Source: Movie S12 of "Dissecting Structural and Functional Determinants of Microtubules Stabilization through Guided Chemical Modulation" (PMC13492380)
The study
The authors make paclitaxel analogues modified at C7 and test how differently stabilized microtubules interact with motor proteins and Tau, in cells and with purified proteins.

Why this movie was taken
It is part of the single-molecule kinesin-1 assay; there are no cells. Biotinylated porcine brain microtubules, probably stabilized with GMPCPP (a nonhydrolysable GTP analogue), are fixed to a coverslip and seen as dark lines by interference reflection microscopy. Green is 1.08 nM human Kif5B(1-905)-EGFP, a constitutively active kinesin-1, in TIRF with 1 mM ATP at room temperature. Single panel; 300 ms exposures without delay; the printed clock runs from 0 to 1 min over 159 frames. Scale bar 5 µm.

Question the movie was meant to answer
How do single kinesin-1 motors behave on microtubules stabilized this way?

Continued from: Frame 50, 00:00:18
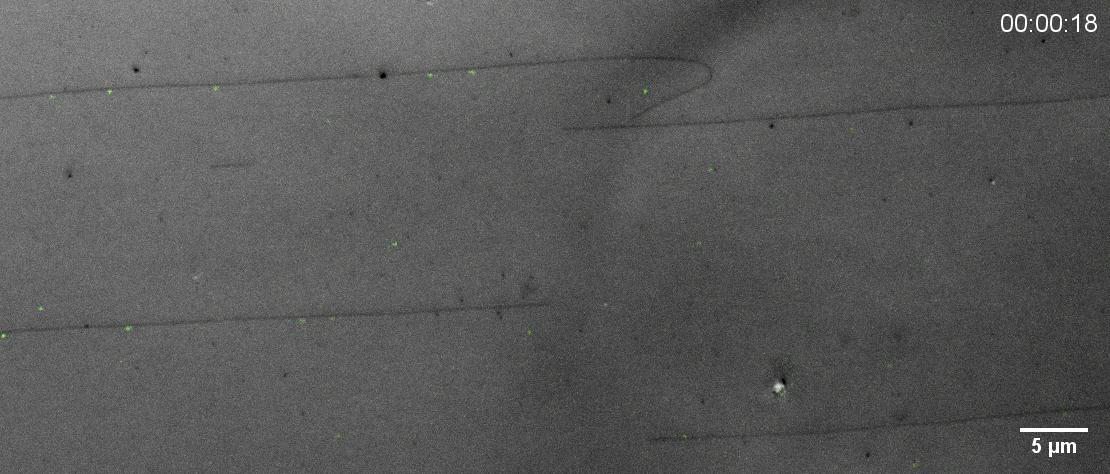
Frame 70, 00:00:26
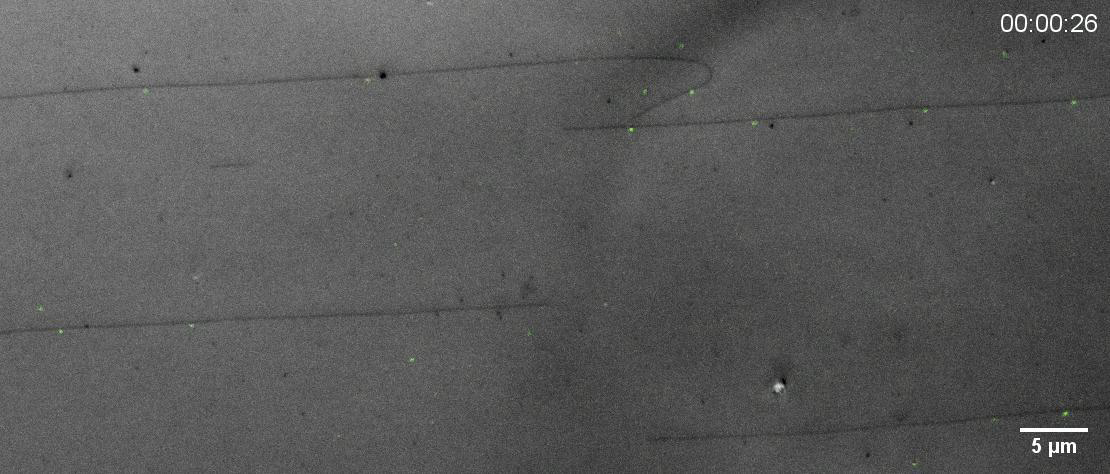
Kinesins from solution have repopulated the right-hand microtubules, so the earlier scarcity was probably chance turnover rather than loss of active motors or damaged lattice. On the upper-right microtubule, a newcomer walks about 2.8 µm away from the presumed minus end at about 0.7 µm/s, and others bind farther along. A bright motor on the lower-right one advances the same way.

Another motor lands on the hairpin's folded arm and walks about 2 µm toward the bend, a second run supporting the arm's free end as the minus end.

On the lower-left lattice, the first long-distance walker adds about 4.6 µm, for some 14 µm since it entered. A second motor entering behind it nearly stops for just over a second, then resumes. It halts within about 0.1 µm of the place where the first one paused some 15 s earlier, which favours a feature of the track there over a random motor fault, though two pauses could still be chance.

On the upper-left, the bright motor adds about 5 µm, for over 18 µm in all. The rear stalled site ahead of it empties just after a new motor lands beside it; one spot then walks about 4 µm onward, so either the occupant restarted or it was lost as the newcomer passed.

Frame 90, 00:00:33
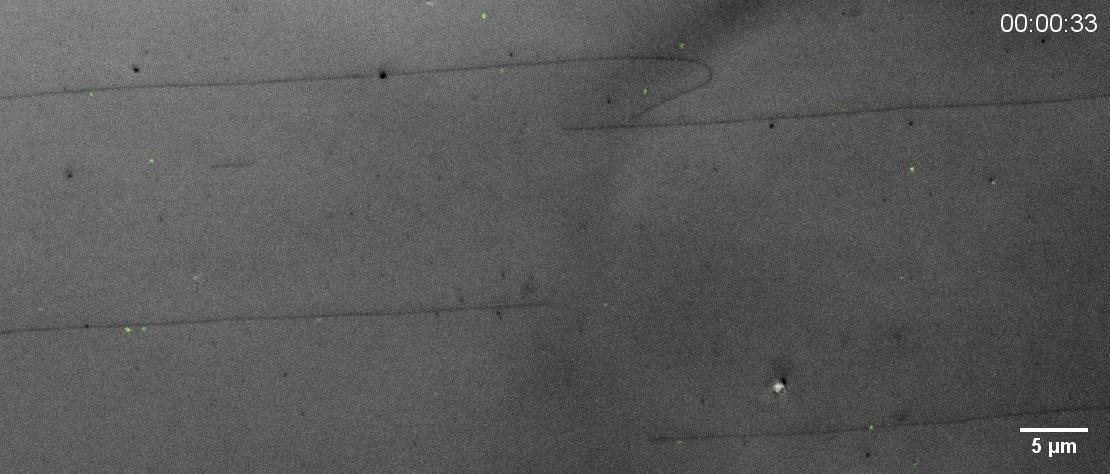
Kinesins keep landing and walking toward the presumed plus ends, and one stops beside a particle. On the upper-right microtubule, a walker reaches a dark particle, halts within a few tenths of a micrometre of it, then fades. Blocking by the particle is likely, but a pause followed by bleaching is possible. Behind it, another motor lands near the minus end and is followed for about 4 µm, after which that lattice is nearly bare.

On the upper-left one, the bright motor pauses for about a second where the front stalled motor used to sit, then walks on, so a feature of the lattice there may hinder stepping even after that motor has gone. Behind it, another walker covers about 5 µm at 0.7 µm/s. The folded-arm walker reaches the edge of the bend and disappears, so passage around the curve remains unshown.

On the lower-left one, the second long-distance walker passes its particle without slowing, adding about 5 µm, while the first dims sharply, probably as its EGFP bleaches, after some 17 µm. Another, nearer the plus end, creeps at about 0.2 µm/s and is lost some 8 µm short of the tip.

On the lower-right one, a motor lands close to the minus end and walks over 2 µm inward, again supporting that polarity, while a stationary motor persists ahead.

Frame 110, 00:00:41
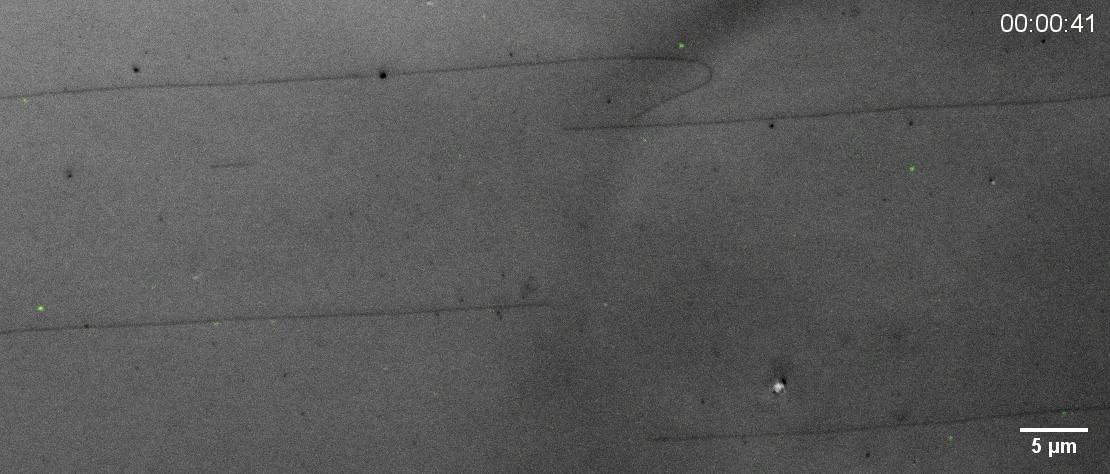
Kinesins keep walking toward the presumed plus ends, now including part of the hairpin bend. A motor appears near the apex and over about 1.9 s moves some 1.2 µm along the curve to the upper arm, at about 0.65 µm/s, seen in every frame between. It then disappears, so bent lattice supports stepping over part of the curve, but a complete passage remains unshown.

On the upper-left microtubule, the bright motor adds about 4.9 µm at 0.65 µm/s, bringing its unbroken run to about 27 µm. On the lower-left one, two motors travel in step about 1 µm apart; the rear one, the second long-distance walker, is lost after more than 11 µm, while the front one continues to about 5.4 µm at 0.7 µm/s. Their constant gap suggests similar stepping rates. A much fainter motor advances steadily about 3 µm toward the plus-end tip.

A motor appears almost at the lower-right minus end and walks about 2 µm inward before it is lost. The long-held stationary motor there also vanishes, by release or bleaching.

Both right-hand lattices are sparsely occupied again. Off the lattices, one glass-bound spot brightens abruptly, perhaps as another motor sticks there.

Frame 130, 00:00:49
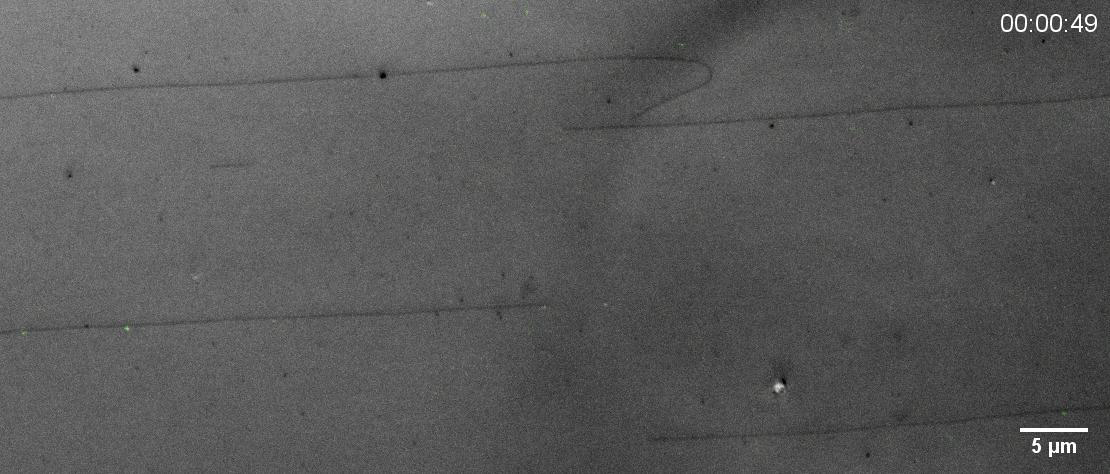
Fewer kinesins now occupy the microtubules, but one walks to a plus end. On the lower-left lattice, a faint motor advances steadily about 4 µm at roughly 0.55 µm/s until its spot lies almost at the tip, about 7 µm from where it was first seen. This firmly supports the inferred polarity, but whether the motor lingers there is not yet known. A bright newcomer farther back is probably a fresh landing, and near the field edge another motor enters at only about 0.3 µm/s, although a faster one crossed the same stretch seconds before.

On the upper-left microtubule, the bright motor walks out of the field after about 29 µm in all. Another creeps at about 0.2 µm/s for some 5 s, well beyond the dark particle, before vanishing; partly impaired heads or local lattice damage could explain this. Brief visits to the folded arm and upper arm near the bend are probably different motors, being too far apart for one walker.

On the lower-right lattice, one spot stays still throughout and another holds for about 2 s, then disappears. The upper-right lattice looks nearly bare. Several glass-bound spots fade, so bleaching may contribute, but new arrivals are also only about half as frequent as before, so fewer motors seem to be landing.

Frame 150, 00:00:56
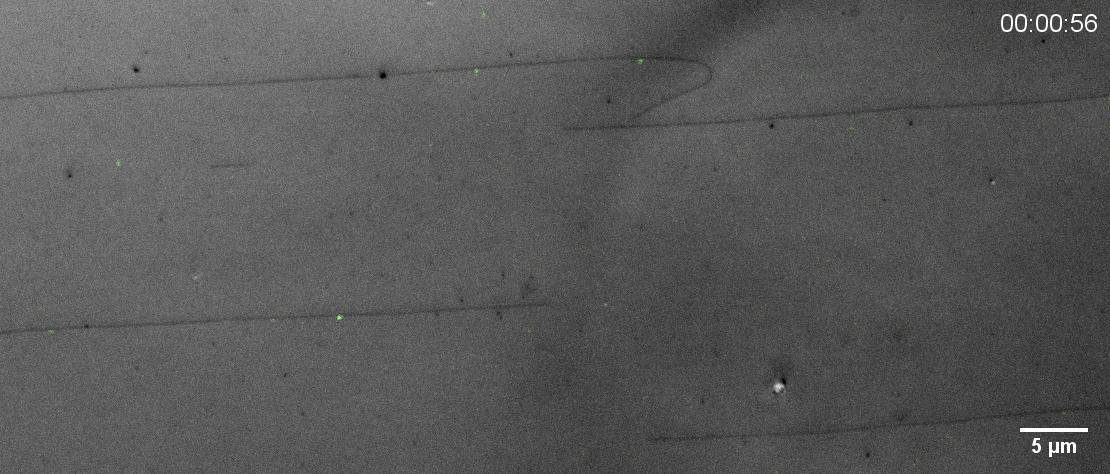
Kinesin-1 motors on one lattice step at clearly different rates, while fresh landings still replace some of those lost. On the upper-left microtubule, the leading motor walks about 3.7 µm in 5 s, about 0.75 µm/s, to the edge of the field. The one behind creeps about 1.6 µm in the same time, about 0.3 µm/s, then vanishes. On the lower-left one, the slow motor near the field edge keeps to about 0.3 µm/s throughout, on a stretch a normal walker had just crossed. Because slow and fast motors share filament and ATP, an impaired head is the likelier cause, with a locally poor protofilament as the alternative. Nearer the hairpin bend, a new motor advances about 2.3 µm at 0.7 µm/s.

Also on the lower-left microtubule, the bright newcomer proves to be a walker, covering over 2 µm before disappearing; another bright motor later lands ahead. The motor near the plus-end tip stays for two more frames and is gone within about a second, again suggesting little retention there.

The upper-right lattice receives brief visitors, and one motor near the field edge scarcely moves for over 2 s. The lower-right one ends with no clear motor.

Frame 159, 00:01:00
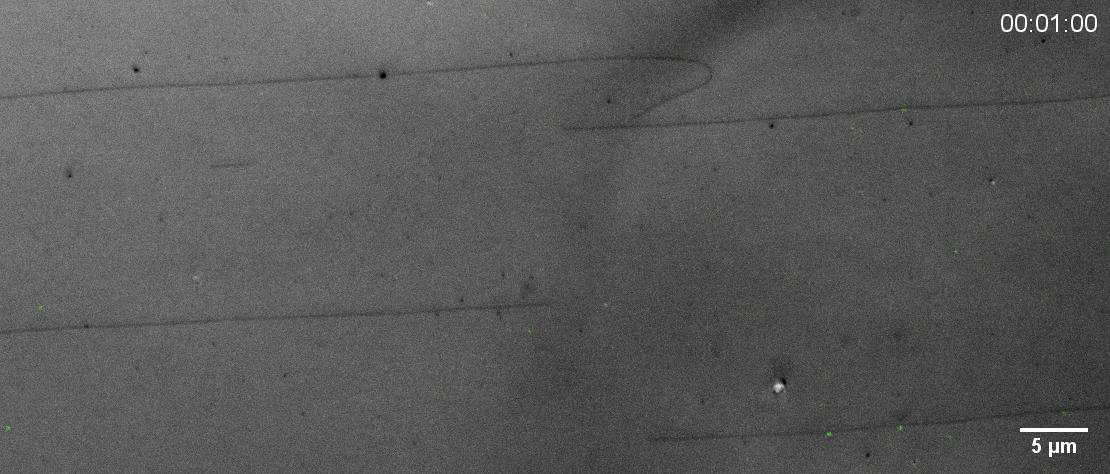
Kinesin-1 is still landing and walking at the end, while occupancy shifts between filaments. On the lower-left microtubule, the bright newcomer dims early, probably because some of its EGFP bleaches, yet walks about 1.8 µm at 0.7 µm/s before vanishing. A motor near the hairpin bend advances about 0.9 µm at a similar rate, then is lost, and both left-hand lattices end almost bare.

New walkers bind both right-hand microtubules and advance about 0.9-1 µm in 1.5 s, roughly 0.6-0.7 µm/s, away from their presumed minus ends. On the lower-right one, a faint motor near the field edge stays still, and another spot appears ahead of the walker. Another motor sticks briefly to glass between filaments.

These fresh runs argue against general motor or lattice failure. Across the minute, the intact lattice supports plus-end-directed walking, mostly near 0.6-0.7 µm/s, alongside slow and stalled motors. Without another lattice for comparison, the movie cannot show what the stabilizer changes.

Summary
Single kinesin-1 spots land from solution on surface-fixed microtubules, step toward the plus end using ATP, and then release or bleach. Within the first 2 s, motors on the upper-left lattice walked away from the hairpin bend while those on the lower-left one walked the opposite way, so the two filaments probably lie with opposite polarity. By 2-8 s, walkers also indicated the polarity of both right-hand lattices. Most moved at about 0.6-0.7 µm/s. Many runs ended within 1-3 µm, but some were exceptionally long: one bright spot crossed the upper-left lattice for about 29 µm (0-44 s), and two on the lower-left covered about 17 µm (3-33 s) and 11 µm (18-37 s). Others stalled, paused for about a second and resumed (8-33 s), or crept at 0.2-0.3 µm/s (about 27-33 s and 43-59 s). One motor stopped beside a particle (26-33 s), although others passed particles freely. One walked about 7 µm to a plus-end tip near 49 s and was gone within about a second. After about 38 s, lattice occupancy fell to about a third and new arrivals to about half, with bleaching probably contributing to the first. Fresh walkers at 1 min showed that motors and lattice still worked. The microtubules showed no visible break or shortening.

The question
The movie answers partly. On these microtubules, many kinesin-1 motors walk processively in one direction per filament, mostly at 0.6-0.7 µm/s, close to the 0.7 µm/s at which kinesin drives GMPCPP microtubules in gliding assays (PMC10505170), while a minority stall, pause or creep. The long walks, followed through nearly every frame from 0 to 44 s, show this best; 43-60 s adds the slow motors and renewed walking. Run lengths and dwell times remain uncertain as averages: some motors were already bound or left the field, one spot may hold several motors, and bleaching mimics release. A little over 2 s also seems to be missing between the first two frames. Landing rates per filament length were not measured. With no second lattice in this movie and the stabilizer itself not certain, nothing can be attributed to GMPCPP.

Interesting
1. Two walkers paused for about a second at the same place on the lower-left lattice, 15 s apart (about 8-9 and 23-25 s). On the upper-left lattice, two motors arrested about 0.9 µm apart delayed some later walkers without blocking them, and the longest walker paused where one had sat after it was gone (about 32 s). A lattice defect, damaged tubulin or an unlabelled bound motor could cause this. Moderate confidence, as the cases are few, and single kinesins at engineered defects detached early rather than paused (PMC5347089). Pooled kymographs and labelled tubulin would test whether pauses cluster at lattice features.

2. A few runs reached 11-29 µm, far beyond the roughly 1 µm usual for single kinesin-1 (PMC5347089). Small motor clusters, low ionic strength or the lattice state could prolong binding. Fairly sure of the distances, unsure of the cause. The longest walker was bright and dimmed by about half at 5-6 s without slowing, which fits more than one EGFP but does not separate a dimer from a cluster. Bleaching-step counts, and salt and stabilizer comparisons, would test this.

3. Slow and normal walkers shared both left-hand filaments at 43-59 s. The lower-left one kept to about 0.3 µm/s for nearly 14 s on a stretch that a normal walker had just crossed, which favours an impaired motor over the lattice. Fairly sure of the speed difference, moderately of the cause. Freshly affinity-purified active motors should make such creepers rarer.

